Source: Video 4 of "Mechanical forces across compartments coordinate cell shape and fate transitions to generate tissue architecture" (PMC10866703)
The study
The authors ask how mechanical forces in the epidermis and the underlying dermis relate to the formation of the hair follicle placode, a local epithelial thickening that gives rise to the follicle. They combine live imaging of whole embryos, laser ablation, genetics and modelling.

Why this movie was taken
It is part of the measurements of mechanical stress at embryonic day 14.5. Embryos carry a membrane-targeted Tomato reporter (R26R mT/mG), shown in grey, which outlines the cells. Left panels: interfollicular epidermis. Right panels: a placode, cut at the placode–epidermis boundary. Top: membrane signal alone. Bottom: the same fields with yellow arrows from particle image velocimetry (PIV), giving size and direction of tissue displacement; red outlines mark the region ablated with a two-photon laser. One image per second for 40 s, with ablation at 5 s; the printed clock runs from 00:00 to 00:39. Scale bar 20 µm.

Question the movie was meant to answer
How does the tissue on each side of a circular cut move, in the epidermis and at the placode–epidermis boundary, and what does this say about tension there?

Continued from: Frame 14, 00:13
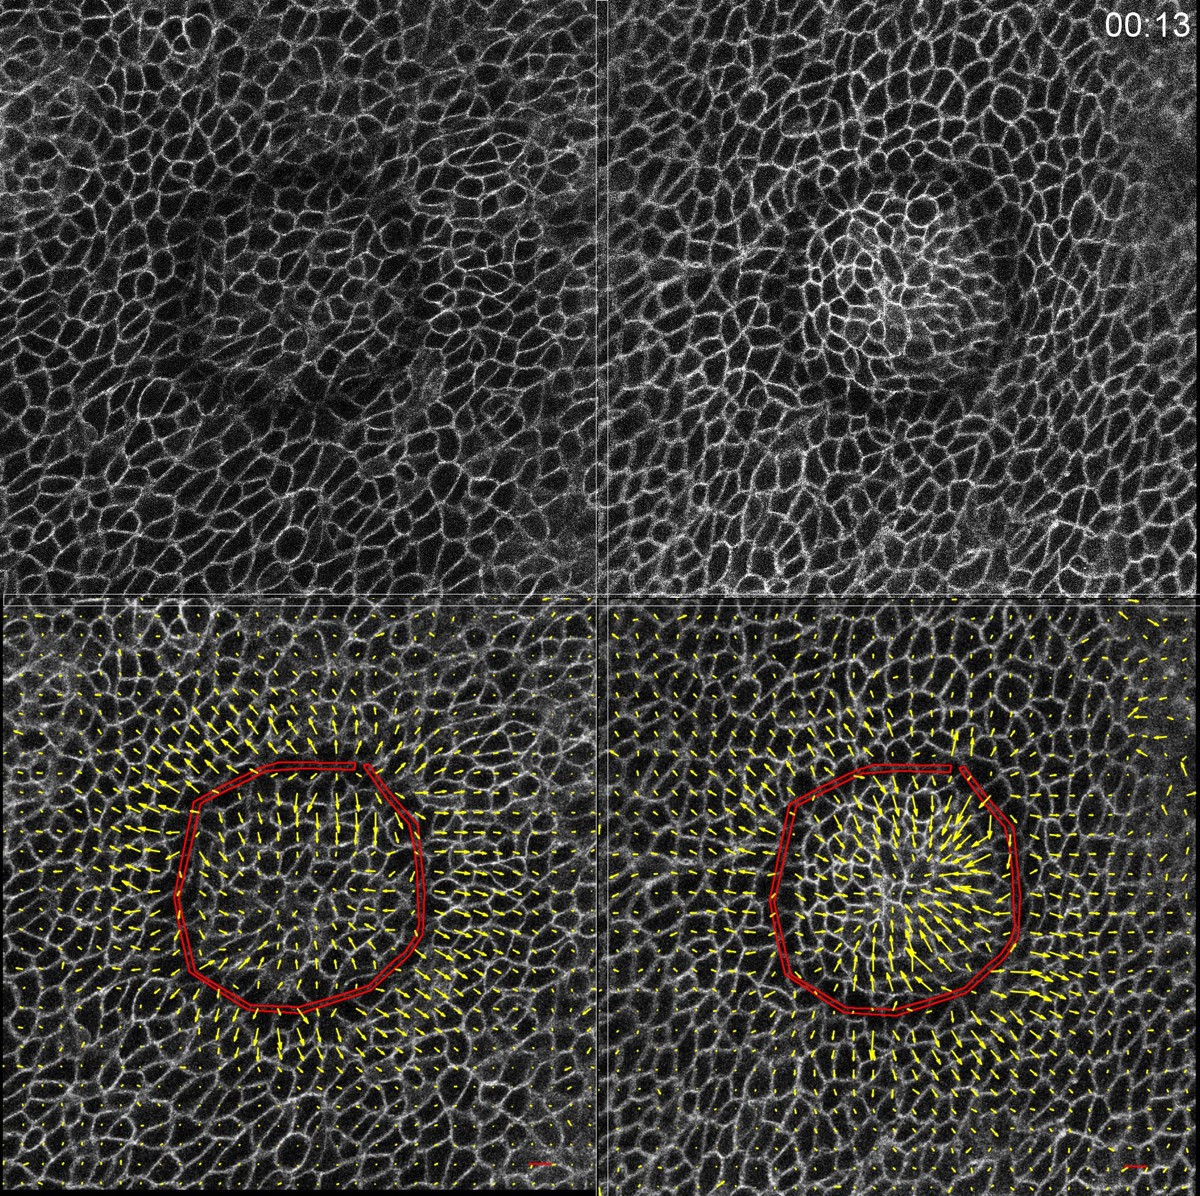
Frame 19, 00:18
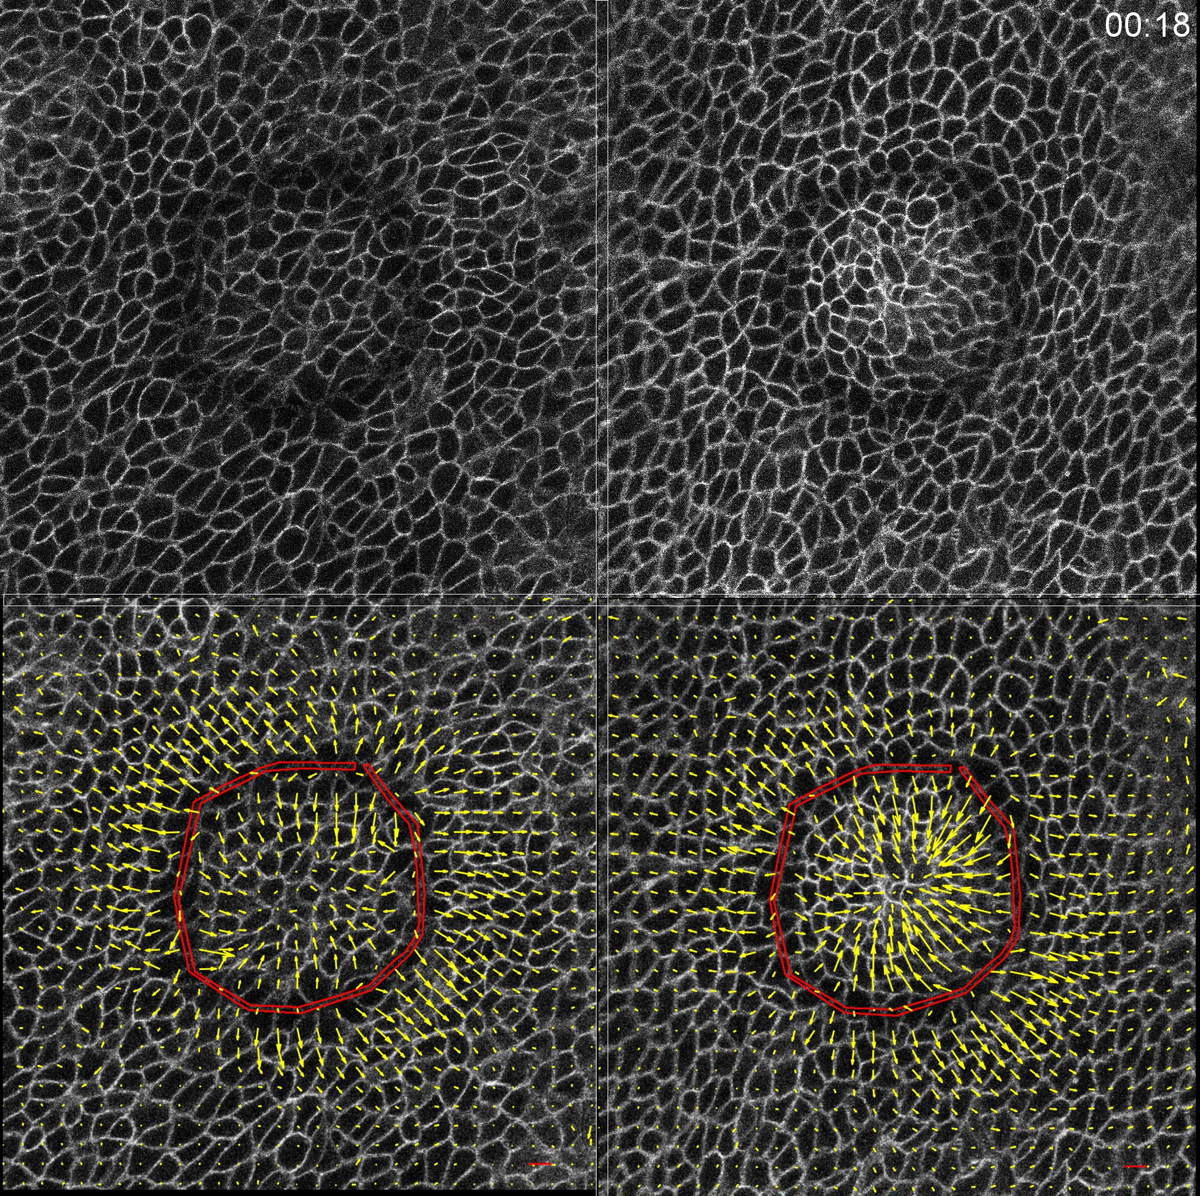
Both tissues continue to creep apart 13 s after the cut, with no reversal and no sign of the wound being drawn closed. Displacement has grown by about a third in these five seconds, so much of the load was still being released against drag and basal attachment. Active actomyosin wound closure generally takes longer.

The gain is on both sides of each cut and is largest within the placode, whose rim cells have moved a further 0.2 µm inward, to about 0.8 µm; the surrounding epidermis gains 0.13–0.17 µm. Around the placode, two opposed flanks now retract roughly twice as far as the flanks between them, which suggests that pull on the placode, or resistance around it, is anisotropic. Around the epidermal cut the same tendency, across the long axis of the cells, is much weaker. Uneven cutting could contribute.

Inside, the epidermal patch stays nearly still at its centre. Placode cells converge more fully, but those on one side move less than half as far as those opposite, placing the still point a few micrometres off-centre. That side may be better anchored or less completely severed, so the placode is not shrinking uniformly.

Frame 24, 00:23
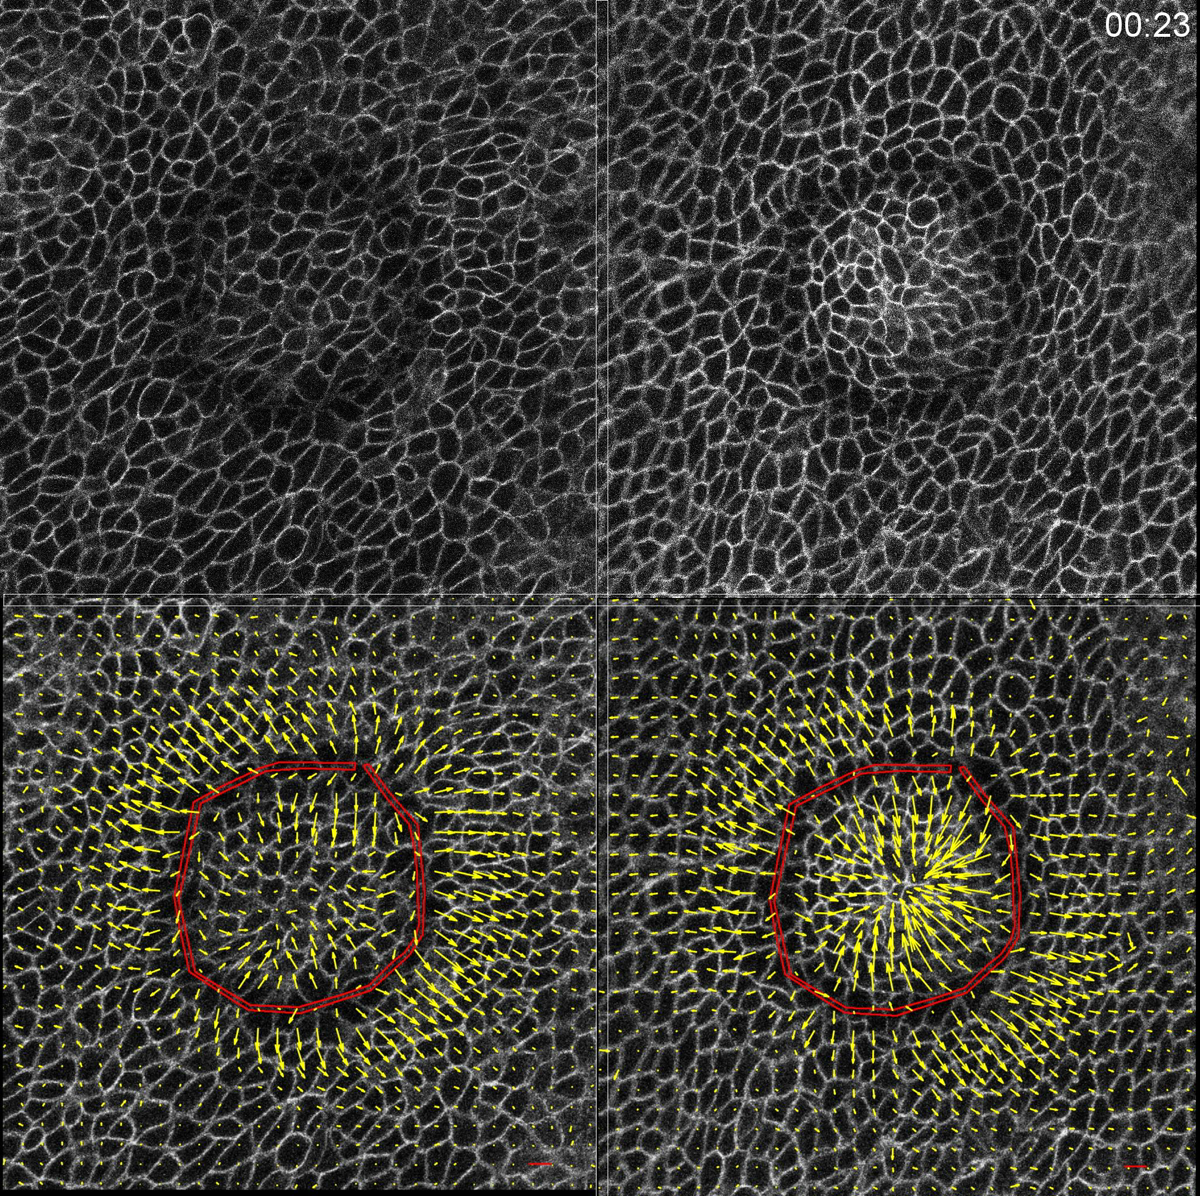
Both tissues are slowing toward a new mechanical balance 18 s after the cut but have not reached it. Cells keep their neighbours, nothing moves back toward the wound, and displacements grow by another 15–25% outside the cuts and in the placode over these five seconds, at about 0.02–0.03 µm/s, a third of the initial speed. Basal attachment and the tissue's own elastic resistance are probably taking up more of the released tension.

Inward relaxation of the epidermal patch is now clearer around its lower rim as well as its upper one, while its centre still holds. That fits a tensed sheet anchored from below, shrinking mainly at its free edge.

The placode cells still move most, converging on the same off-centre point. Cells on the fast-moving flank have outlines drawn out toward that point, while those opposite are open and rounded, but both looked this way before the cut. The recoil therefore did not create these shapes; shortening of only about 3–4% across the group is too small to see in single cells. The fast flank's long outlines may instead reflect tall, tilted cells, already unlike their neighbours opposite.

The surrounding epidermis keeps its two dominant retracting flanks, so the anisotropy is stable rather than a tracking fluctuation.

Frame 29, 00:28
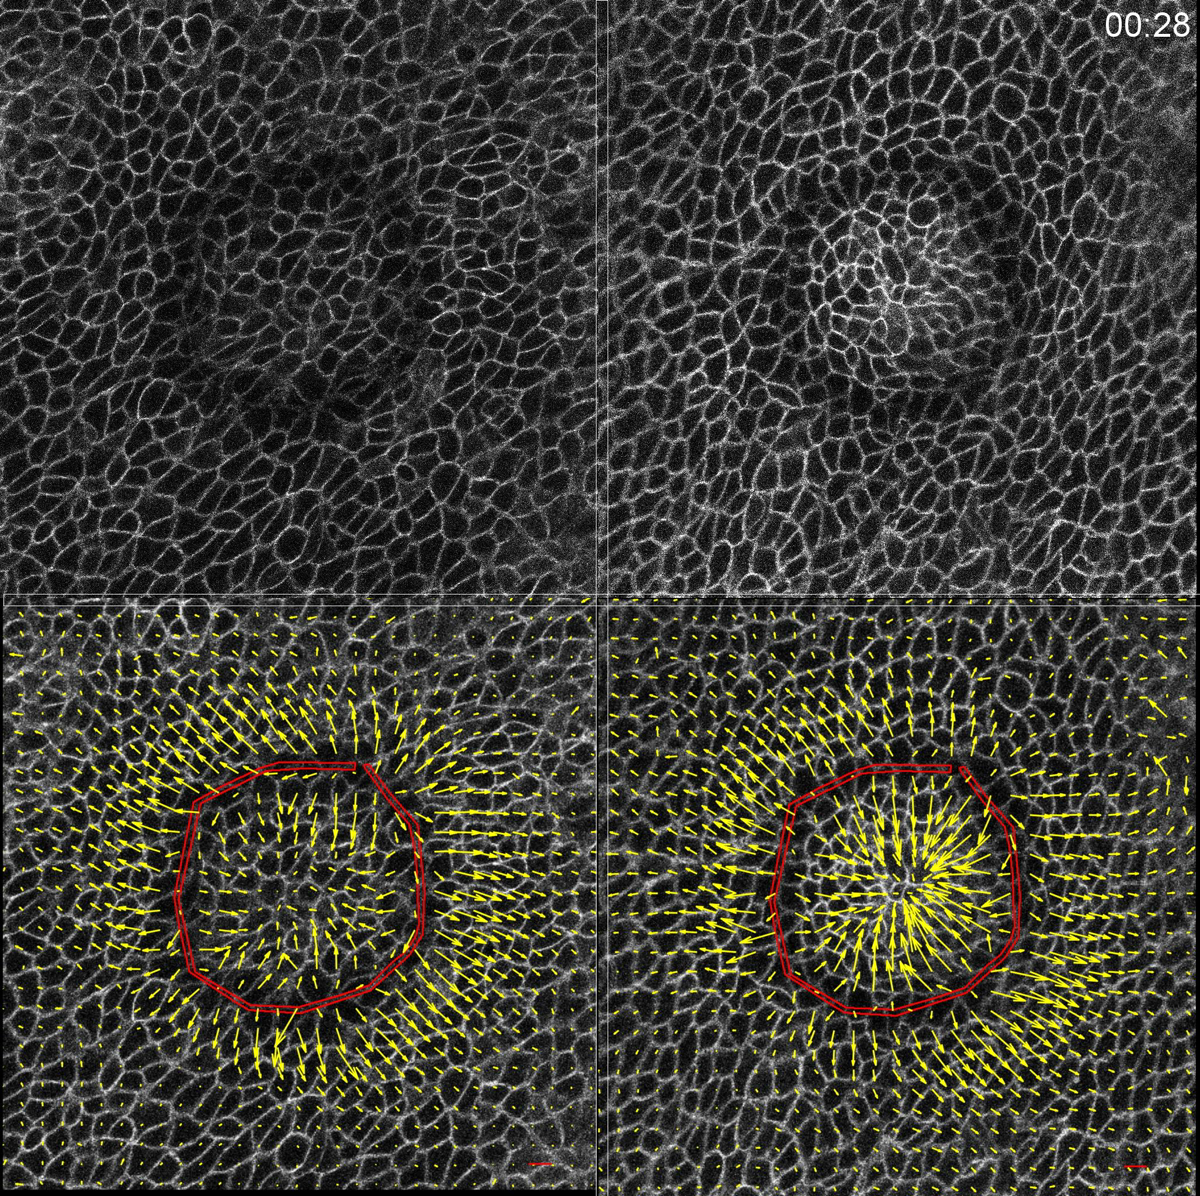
Both tissues are closer to their relaxed shapes 23 s after the cut but still creep, at about 0.02 µm/s or less. Cells keep their neighbours, the inner displacement pattern of the placode hardly changes, and no sustained return toward the wound appears, so contractile closure is not yet detectable.

The remaining movement is clearest in the epidermis outside the cuts, in both fields, and small outward displacements now reach more distant cells. They point away from the cut on opposite flanks, so uniform embryo drift cannot explain them. Probably the cell sheet is still passing the lost load outward through its junctions, slowed by drag and basal attachment.

This slow phase carries different information from the early recoil. Initial speed depends on tension relative to drag, whereas the displacement finally reached depends on tension relative to stiffness and anchorage. The placode's deep, lasting convergence, roughly 3–4% shortening against about 2% in the epidermal patch, therefore shows that it shortens more once released, but not whether it pulled harder or simply resisted less.

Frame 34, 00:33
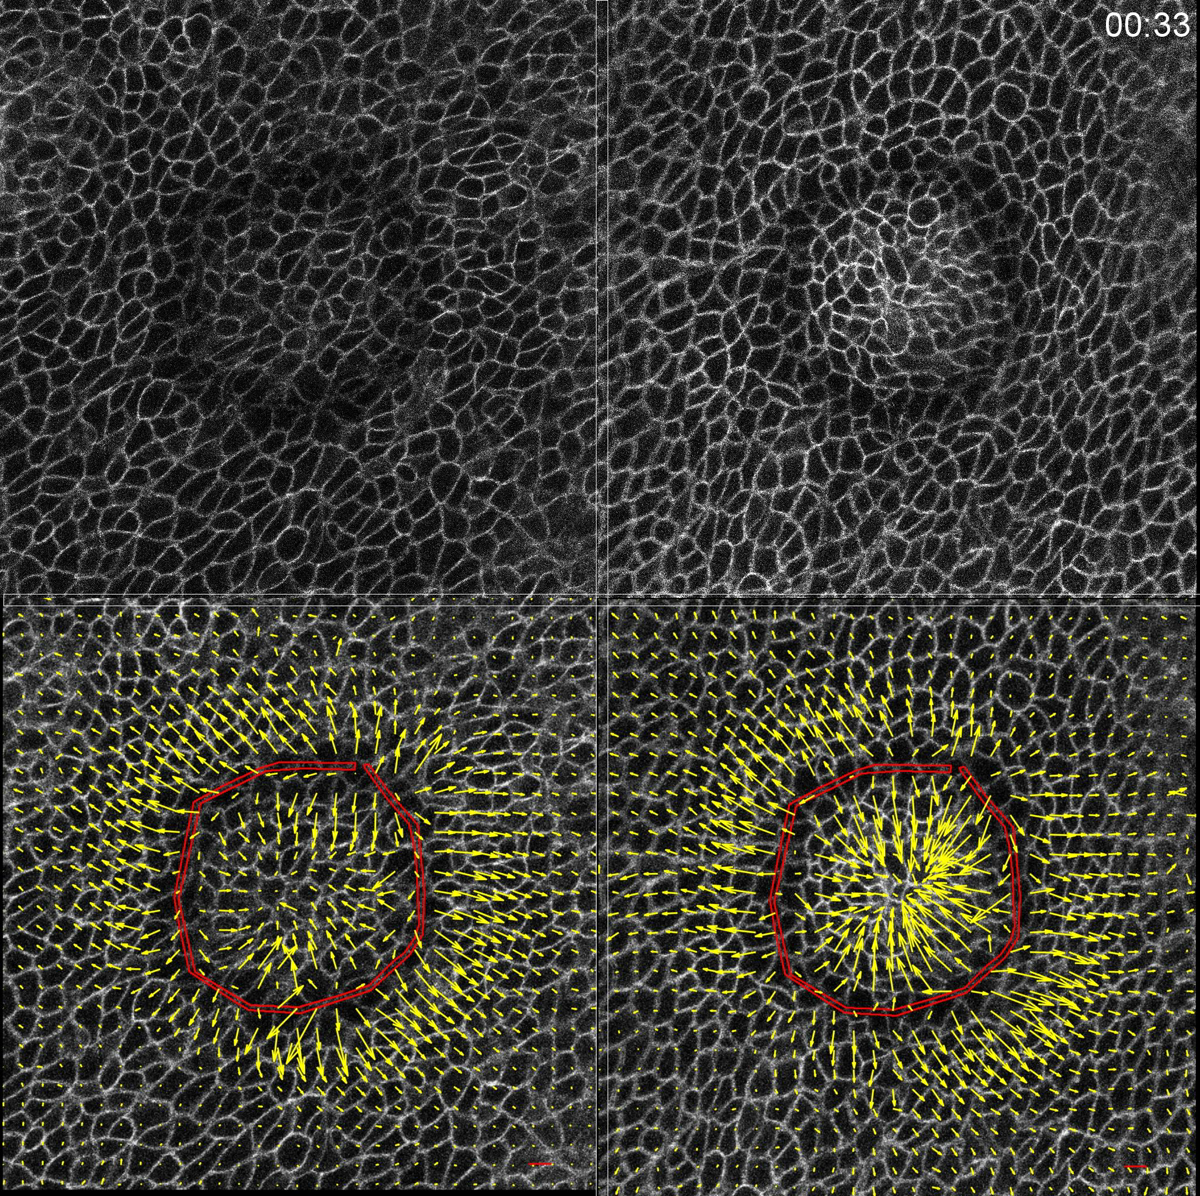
Both tissues creep only slightly further 28 s after the cut. Epidermal cells keep their neighbours, their patch remains drawn in near its rim, and the placode still converges on the same off-centre point. No sustained movement returns toward either wound, so any contractile repair is still too weak or too early to detect. Crossed arrows near the epidermal ring come and go in dim tissue and are probably mistracked.

Within the placode, cells on the fast-moving flank keep the elongated outlines they had before the cut. The recoil continues through small, graded displacements shared by the whole group rather than visible reshaping of single cells.

Outward displacement still grows by a few hundredths of a micrometre, including in distant cells around the placode. This fits load still spreading slowly through the sheet, although the steps are near the limit of what can be measured. The stronger retraction on the placode's two opposed flanks remains stable.

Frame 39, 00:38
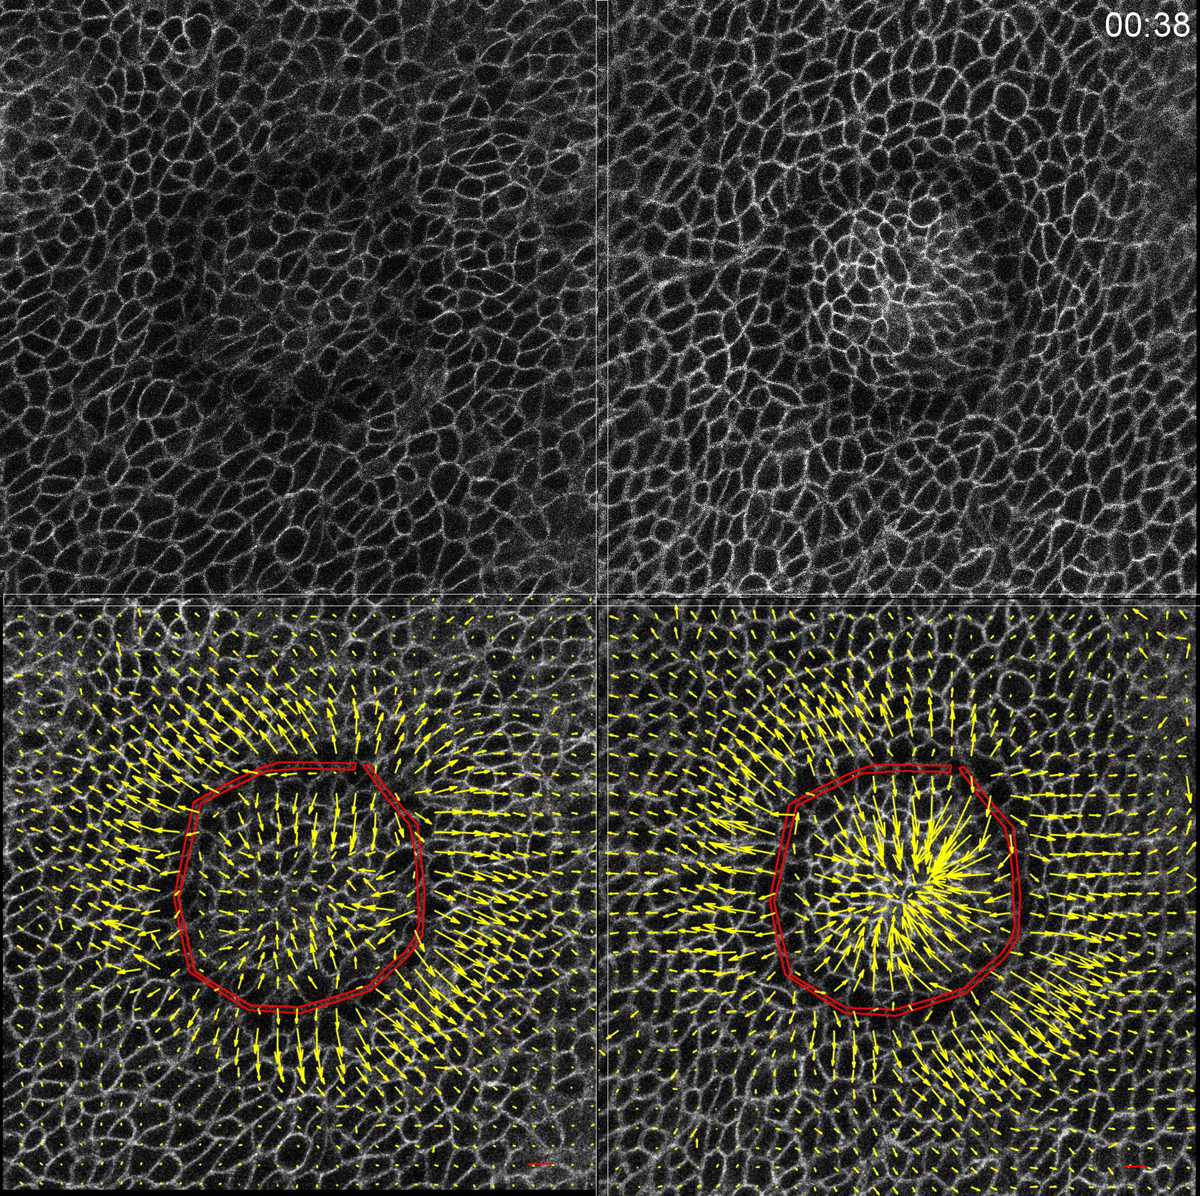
Both tissues are close to balance 33 s after the cut: cells keep their neighbours, most displacements change by a few hundredths of a micrometre over five seconds, and neither dimmed ring is drawn closed. Any wound response is not yet strong enough to move cells.

The crossed arrows beside the epidermal ring have given way to orderly outward retraction, supporting mistracking.

The lasting contrast is inside the cuts. Surrounding epidermis near the cut has retracted about 0.9 µm around both, but placode rim cells have moved about 1.2 µm inward against 0.7 µm in the epidermal patch, and halfway in they have moved about twice as far. Before cutting, tension had to balance across each boundary. If the surrounding epidermis is mechanically similar, the matching outward recoil means boundary tension was probably comparable. Larger shortening under similar tension points first to softer placode tissue or weaker basal anchorage; stronger contractility remains possible if anchorage was carrying part of the load.

